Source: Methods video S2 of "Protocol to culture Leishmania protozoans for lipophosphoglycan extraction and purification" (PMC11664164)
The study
A methods paper on growing Leishmania parasites in vitro, taking them through life-cycle stages, and extracting the surface molecule lipophosphoglycan from them.

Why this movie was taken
It is a visual reference for the optional differentiation step, in which procyclic promastigotes are left 6–7 days at 26°C without fresh medium to give metacyclic promastigotes (stationary phase). It is a live light-microscope view of a culture, a single panel. The protocol checks cultures in the plate with an inverted phase-contrast microscope and lists a 10x objective; the exact settings for this clip are not given. No stain or fluorescent marker is described, so the green and lilac tints should not be read as signals. The species is not stated for this clip (the protocol centres on L. braziliensis). No clock or scale bar is visible; frame interval and scale are unknown.

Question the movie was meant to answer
What do the parasites look like at this culture stage, do they move, and how are they arranged relative to one another?

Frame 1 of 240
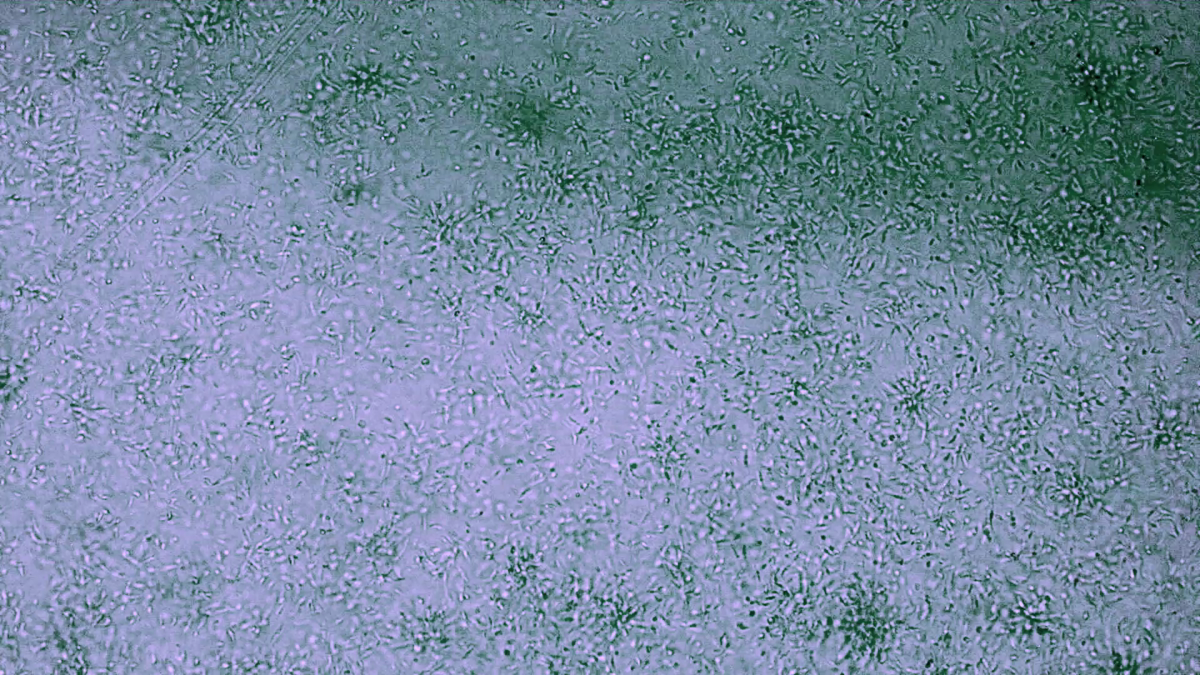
The parasites form a dense, mixed population of single cells and loose clusters, as expected of a culture that has grown for days without fresh medium. Each Leishmania promastigote, the form that lives in the sand fly gut, is a spindle-shaped cell with one anterior flagellum, whose tip-to-base beat normally pulls it forward. Lipophosphoglycan (LPG) and other glycoconjugates coat its surface. In other work, crowding, nutrient depletion and acidification drive some dividing procyclics to stop dividing and become slender, fast, infective metacyclics with modified LPG, which in several species helps them detach from the gut and resist complement.

Here most bodies are slender rods lying in all directions, with no common alignment, while scattered compact, rounded profiles could be rounded cells, dying cells or spindles seen end-on. Several clusters have cells radiating from a crowded centre, resembling the rosettes in which promastigotes typically gather with flagella inward; flagella are not resolved, so that polarity is inferred. The larger dark shading is probably uneven illumination rather than cell density.

Shape alone cannot identify metacyclics at this scale, and a stationary culture is normally a mixture. The coming frames test whether free cells swim and whether clusters hold together.

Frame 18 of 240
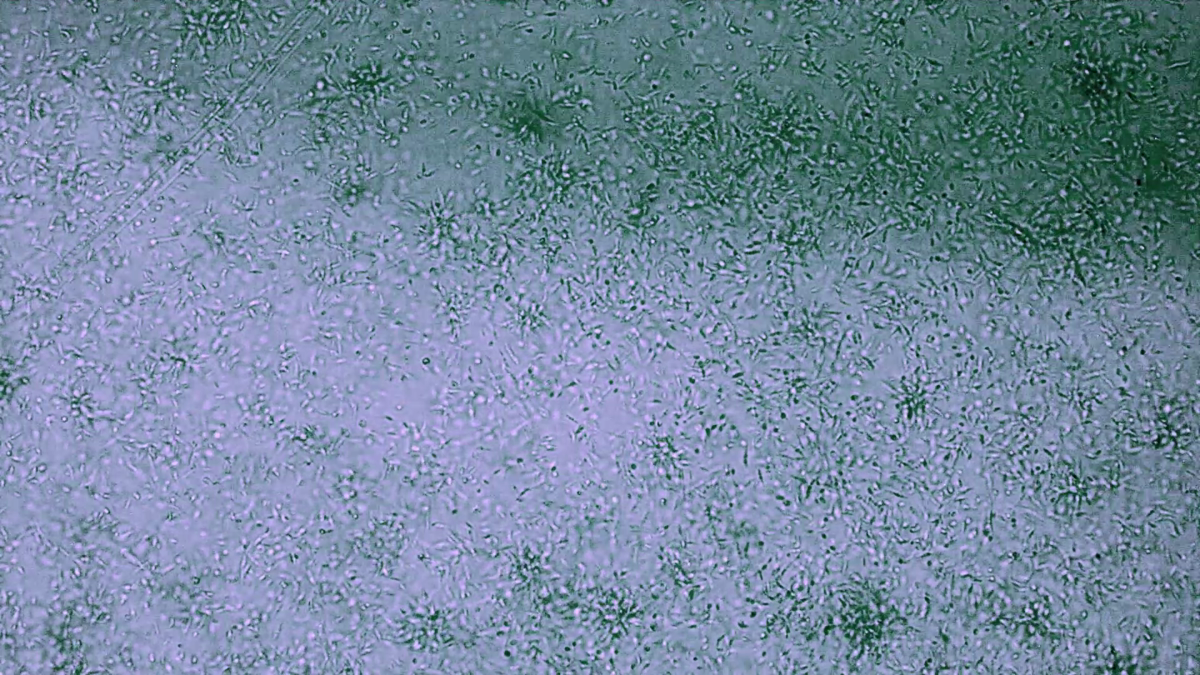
Many separate parasites move, but mostly by turning and wriggling near one spot, while the clusters hold together in place. By this frame nearly half of the dark cell bodies still have the same position and shape as at the start, including a close parallel pair in the clearing, and the others have changed angle, shifted by a small part of a body length or gone in or out of focus. The pattern between the clusters is therefore renewed gradually, not within a few frames. These changes are scattered and differ between neighbours, which fits live cells whose flagella, driven by dynein sliding microtubules, beat without carrying the body far. Crowding, or contact with the plastic, probably limits free swimming; fast cells out of focus could be missed.

Within clusters, the outer bodies change angle around a persistent core, so these cells are tethered but not rigid. If their flagella point inward, opposing pulls would largely cancel; sticking to the plastic could also hold them still. This persistence supports real cell-cell attachment over chance crowding, and suggests that not every cell is a free-swimming metacyclic.

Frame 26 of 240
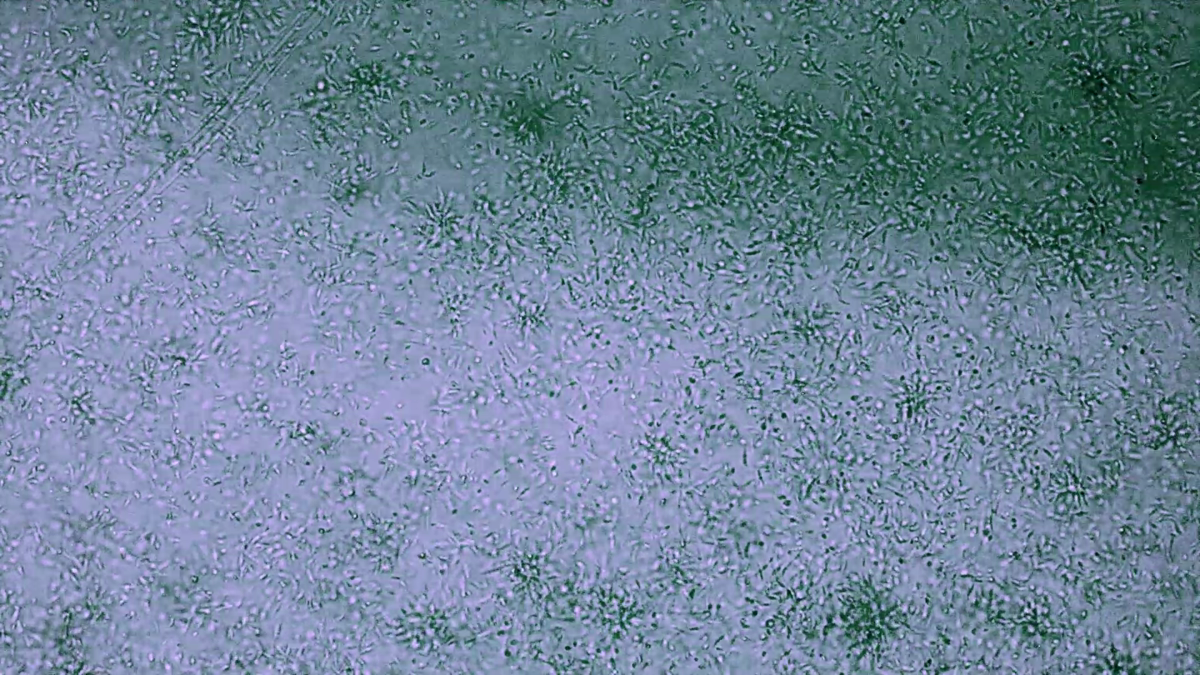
The culture stays in the same state: parasites shift and turn locally among clusters that hold their places, with no net gathering or dispersal. Roughly three-quarters of the dark bodies keep their place and shape over these eight frames, and the rest change angle or contrast in no obvious common pattern. The crowd neither thins nor aligns, so no shared cue or strong current is acting on it.

The clusters keep their cores and places while their outer bodies shift slightly, so the attachments outlast the movements of individual cells. In other work on *Leishmania* cultures, rosettes have been linked to less mature, non-metacyclic promastigotes, so these clusters may hold cells that have not completed differentiation; the movie cannot show that.

A few compact, round profiles, including one beside the central clearing and a dark one in the shaded region, hardly move. They may be immobile, rounded or dying cells, or debris stuck to the dish. Stillness alone does not single them out, because many slender cells are just as still.

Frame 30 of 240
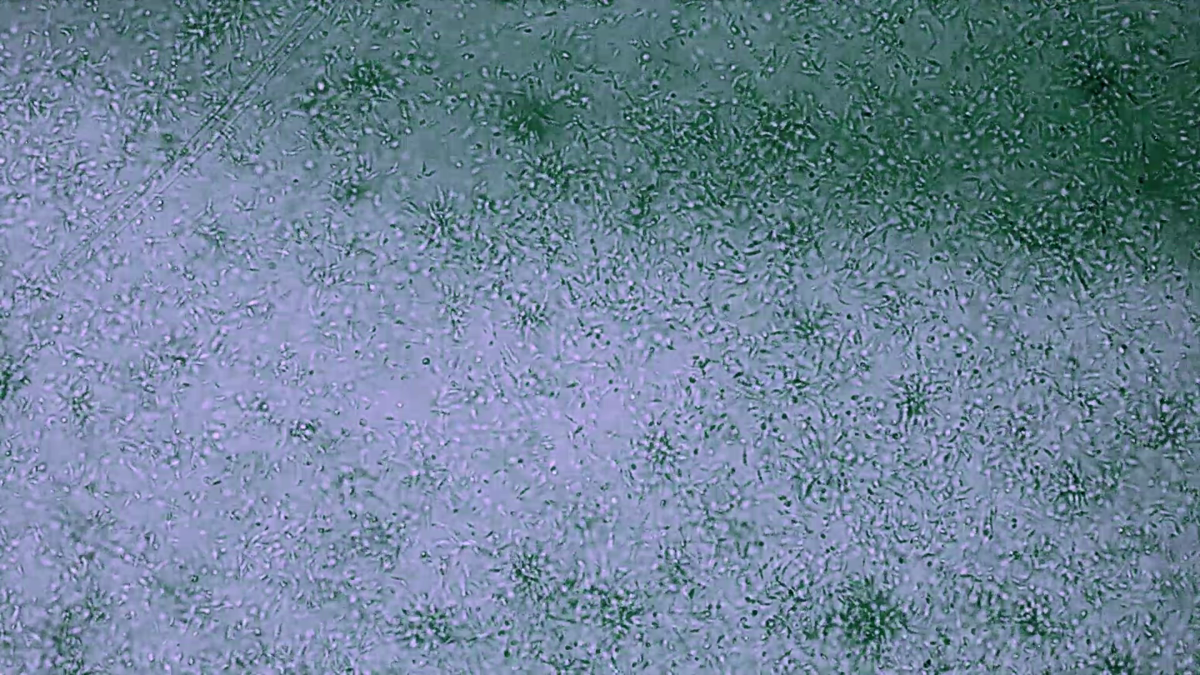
Over these four frames the culture keeps its arrangement, and most separate spindle cells barely move. In and around the central clearing, several slender bodies, including a close, nearly parallel pair, keep almost the same place and angle, while others nearby, especially in the denser crowd, shift slightly or change contrast. More than nine in ten dark bodies keep their place and shape over so short an interval, so movement here is slow relative to the frame rate and uneven between cells.

The stiller cells may be resting on or stuck to the plastic, beating weakly, hemmed in by neighbours, or in poor condition in spent medium. In other work, promastigotes in culture can attach to surfaces through a modified flagellum [PMC10195081], which is one possible reason for stillness, though no flagellum is resolved here. The rosette-like cluster beside the clearing keeps its core as its outer bodies shift slightly, consistent with tethered live cells. Neither stillness nor a slender shape tells us which cells are metacyclic.

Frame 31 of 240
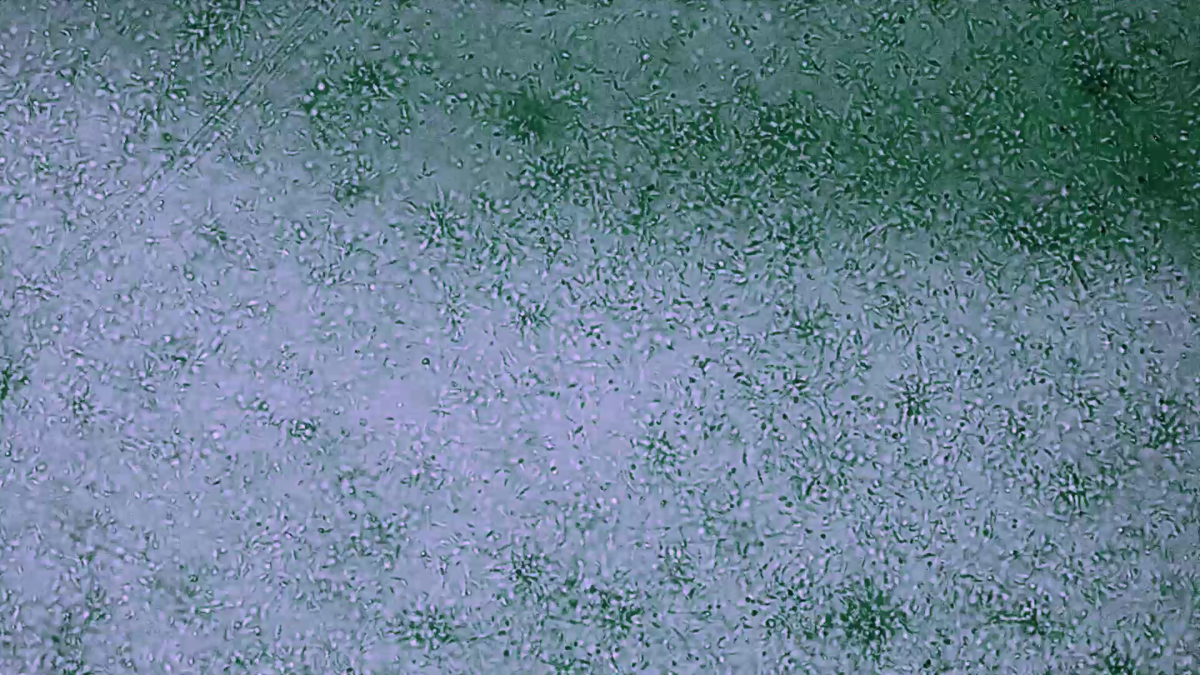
The culture's organisation does not visibly change over this single interval: the parasites remain a mixture of clusters and separate spindle cells. The rosette-like cluster below the shaded crowd keeps its core and radiating bodies, and a long, dark body or pair of bodies at the crowd's edge keeps its place and angle. Several compact, dark, round cells also stay put, which fits immobile, rounded or dying parasites, though one interval is too short to prove it.

Many slender bodies between these landmarks look softer or sharper, but so does the fixed scratch, and the texture changes across the whole field at once. That points to a video-compression refresh rather than a burst of swimming. Almost every dark body is found again at the same spot after the refresh, so the stillness seen over the previous frames belongs to the cells. Flagellar activity is still best judged over longer intervals.

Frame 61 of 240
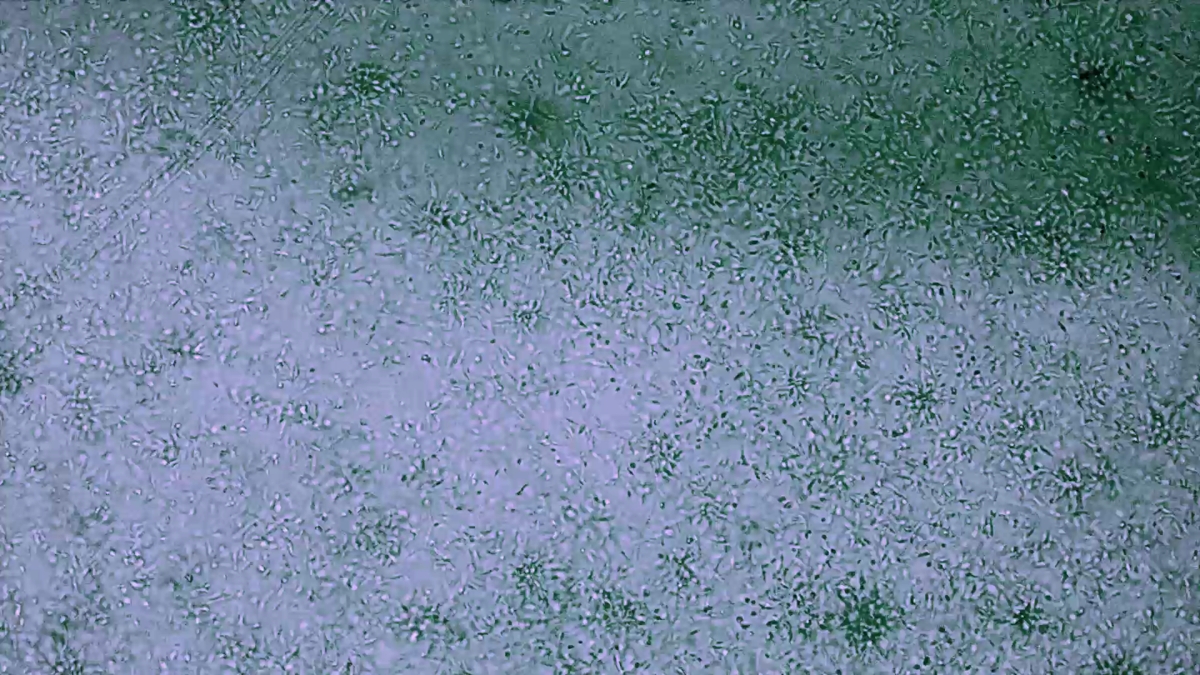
The parasites renew much of their arrangement around the clusters, and this longer interval shows cell activity more convincingly than the last few frames did. About a quarter of the dark bodies are still in the same place and shape at the end; the others have turned, shifted or left focus. Bodies that can be followed over spans like this typically shift only about a fifth of a body length, so turning and wriggling, not long swimming runs, account for most of the change. The rosette below the shaded crowd holds its core throughout, but its radiating bodies repeatedly change angle. Local change beside stable cores fits tethered cells that still beat among largely sedentary separate ones.

The larger cluster nearer the edge of the field also persists, though its outline alternates between compact and more spread. Its outer cells probably pivot, or neighbours pass over it; this is not clear evidence that it is growing or breaking up.

At the crowd's edge, one long dark profile resolves into two bodies side by side, so live cells can pivot there without leaving. Overall, the balance of clustered and separate parasites does not visibly change, as expected over an interval far shorter than days of differentiation.

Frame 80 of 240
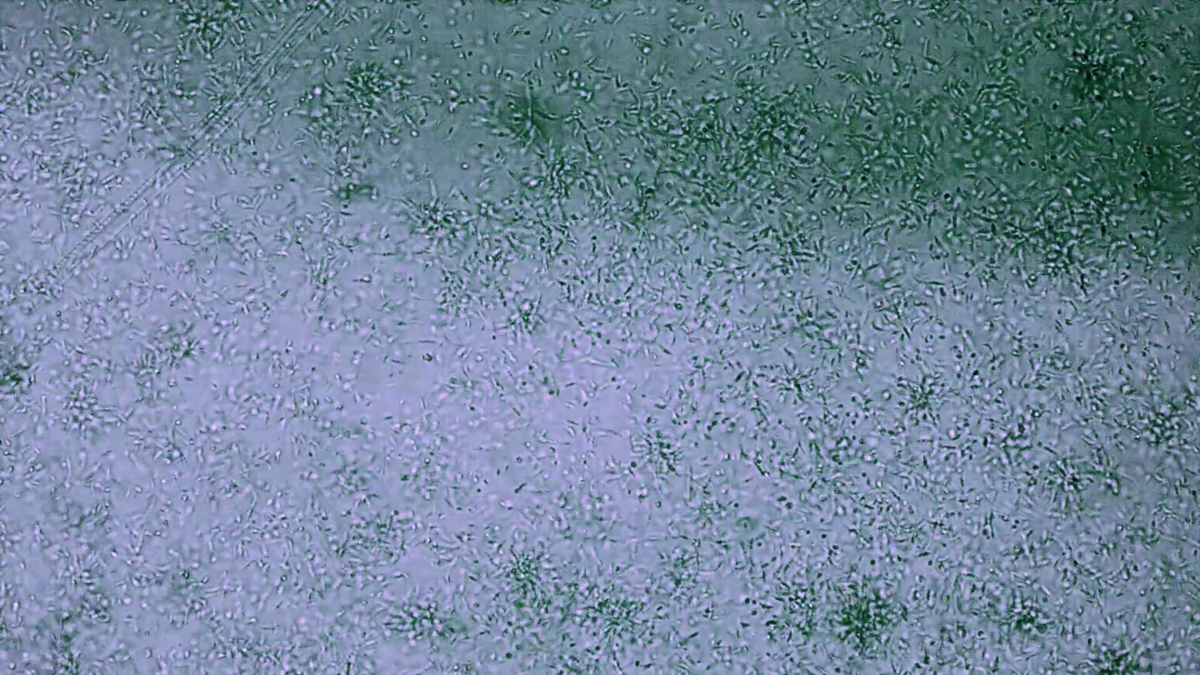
The culture holds its steady state: clusters stay in place while the separate parasites around them change angle and shift a little. Some two in five dark bodies are still recognisable at the same spot after these 19 frames, so the cells between the clusters are only partly rearranged. Three neighbouring clusters below the shaded crowd show this at different tightness. The smallest keeps a compact, star-like centre throughout, whereas the looser one nearest the open area shifts between a spread tangle and a clearer radial arrangement, ending more radial. These changes go back and forth, so they fit tethered cells swinging about their attachment, or cells passing over them, rather than a rosette assembling.

The clusters do not move toward each other or merge, and the spaces between them do not empty. Attachment therefore seems local, with no visible long-range attraction over this interval. Cells could still be exchanged between clusters and medium, since few individuals can be followed in this crowd. Nothing here shows progress toward the metacyclic form.

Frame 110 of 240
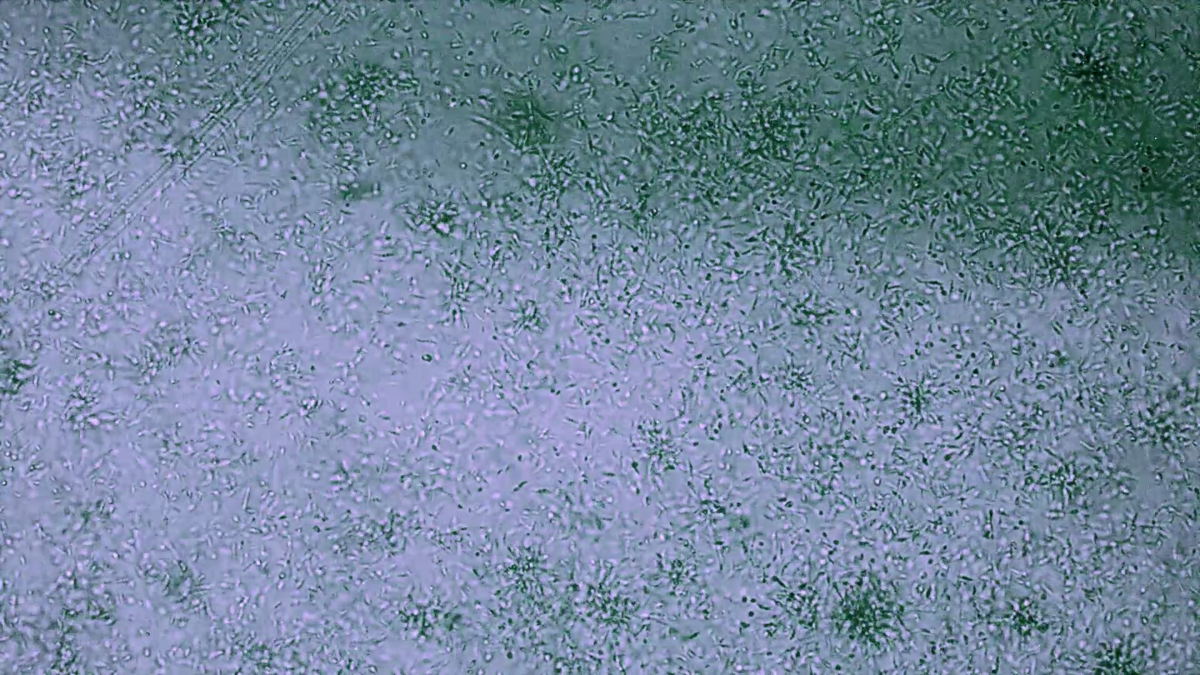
The parasites stay in the same dynamic balance, with tethered cells moving about fixed attachment points while separate spindles slowly turn and shift around them. In the rosette in the evenly lit region, away from the shaded crowd, the core keeps its place throughout, but the surrounding bodies alternate between an open star and a tighter knot, ending tighter. Its looser neighbour also spreads and tightens without moving away. If flagella do point inward, uneven beating could swing the bodies while their pulls largely cancel, but the flagella remain unresolved.

Below the clearing, a loose radial group already present at the start draws into a compact knot with a dark centre within about ten frames and keeps it. Its cells have probably bunched or tilted toward focus at an existing contact, rather than founding a new one. Beside it, a blurred dark patch keeps its place, probably a group above or below the focal plane. The established clusters neither merge nor disperse, and no visible change marks progress toward the metacyclic form.

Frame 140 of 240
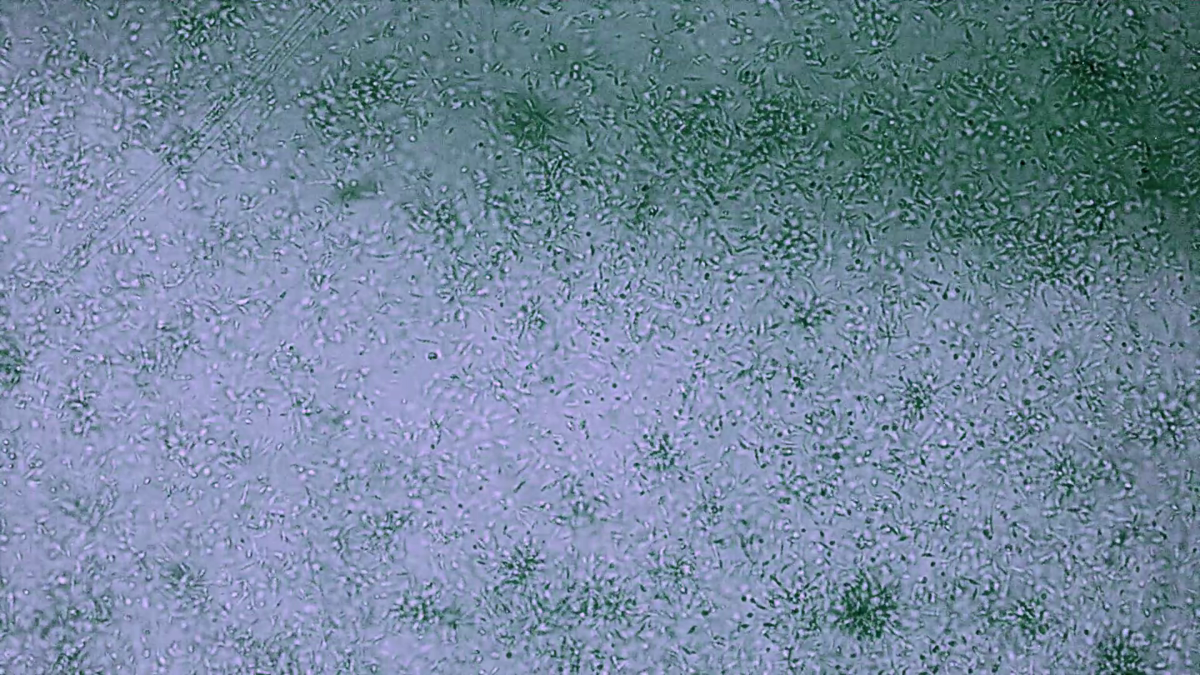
The parasites' large clusters hold, while small groups change in opposite ways: one gathers and another loosens. Below the clearing, where only a faint blur lay at first, a loose group of radiating bodies becomes recognisable over the first third of the interval and remains to the end. Cells may have met and stuck there, or a group may have come into focus; the initial blur favours a change in depth, but no cell can be followed joining. At the edge of the shaded crowd nearest the scratch, a compact knot is distinct at first, becomes diffuse about a third of the way through and has not regained its dark centre by the end. Its cells may have let go, or the group may have lifted out of focus. This tempers my view that the clusters simply persist, since smaller ones may be less stable.

The densest cluster, far from the shaded crowd, keeps its core throughout. Two neighbouring clusters near the edge of the field also stay separate while their outer bodies swing, and the small rosette beside them opens into a star and tightens again. With many cells attached, losing a few would probably matter little to a large cluster. Nothing here distinguishes metacyclics from other promastigotes.

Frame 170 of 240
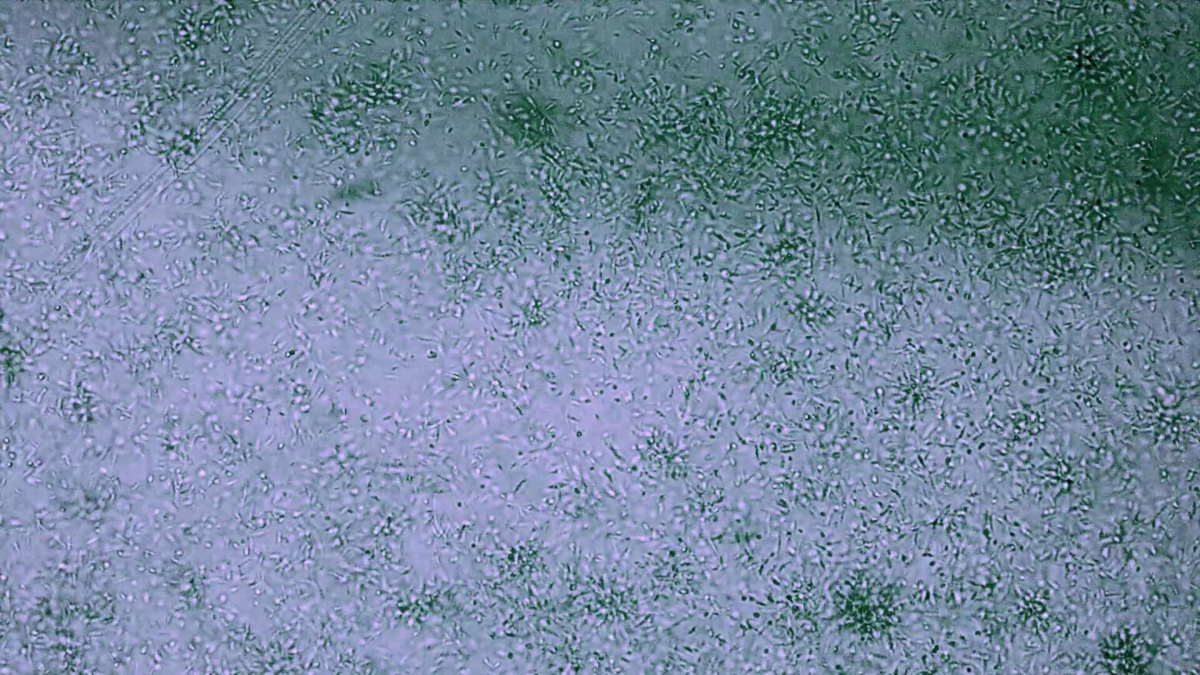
The parasites' smaller groups keep changing while the larger rosettes hold, so attachment looks graded rather than all-or-none. Below the clearing, a small, loose radial group is recognisable through the first half of the interval, then fades into scattered spindles with only a faint darkening left at the site. The blurred, dark patch beside it was there earlier in the movie; it stays at the same site and is clearer in the second half. It is probably a group lying above or below the focal plane, so it need not have received cells from the fading group. At the edge of the shaded crowd, another knot becomes distinct early and persists.

The rosette beside the clearing stays in place but loosens from a dark-centred star into a more open tangle, while its neighbour farther from the shaded crowd keeps a firm core. With few contacts, a small group may break up when a few cells pull free, but shifts in depth could mimic both gain and loss. Separate spindles show no large shared movement.

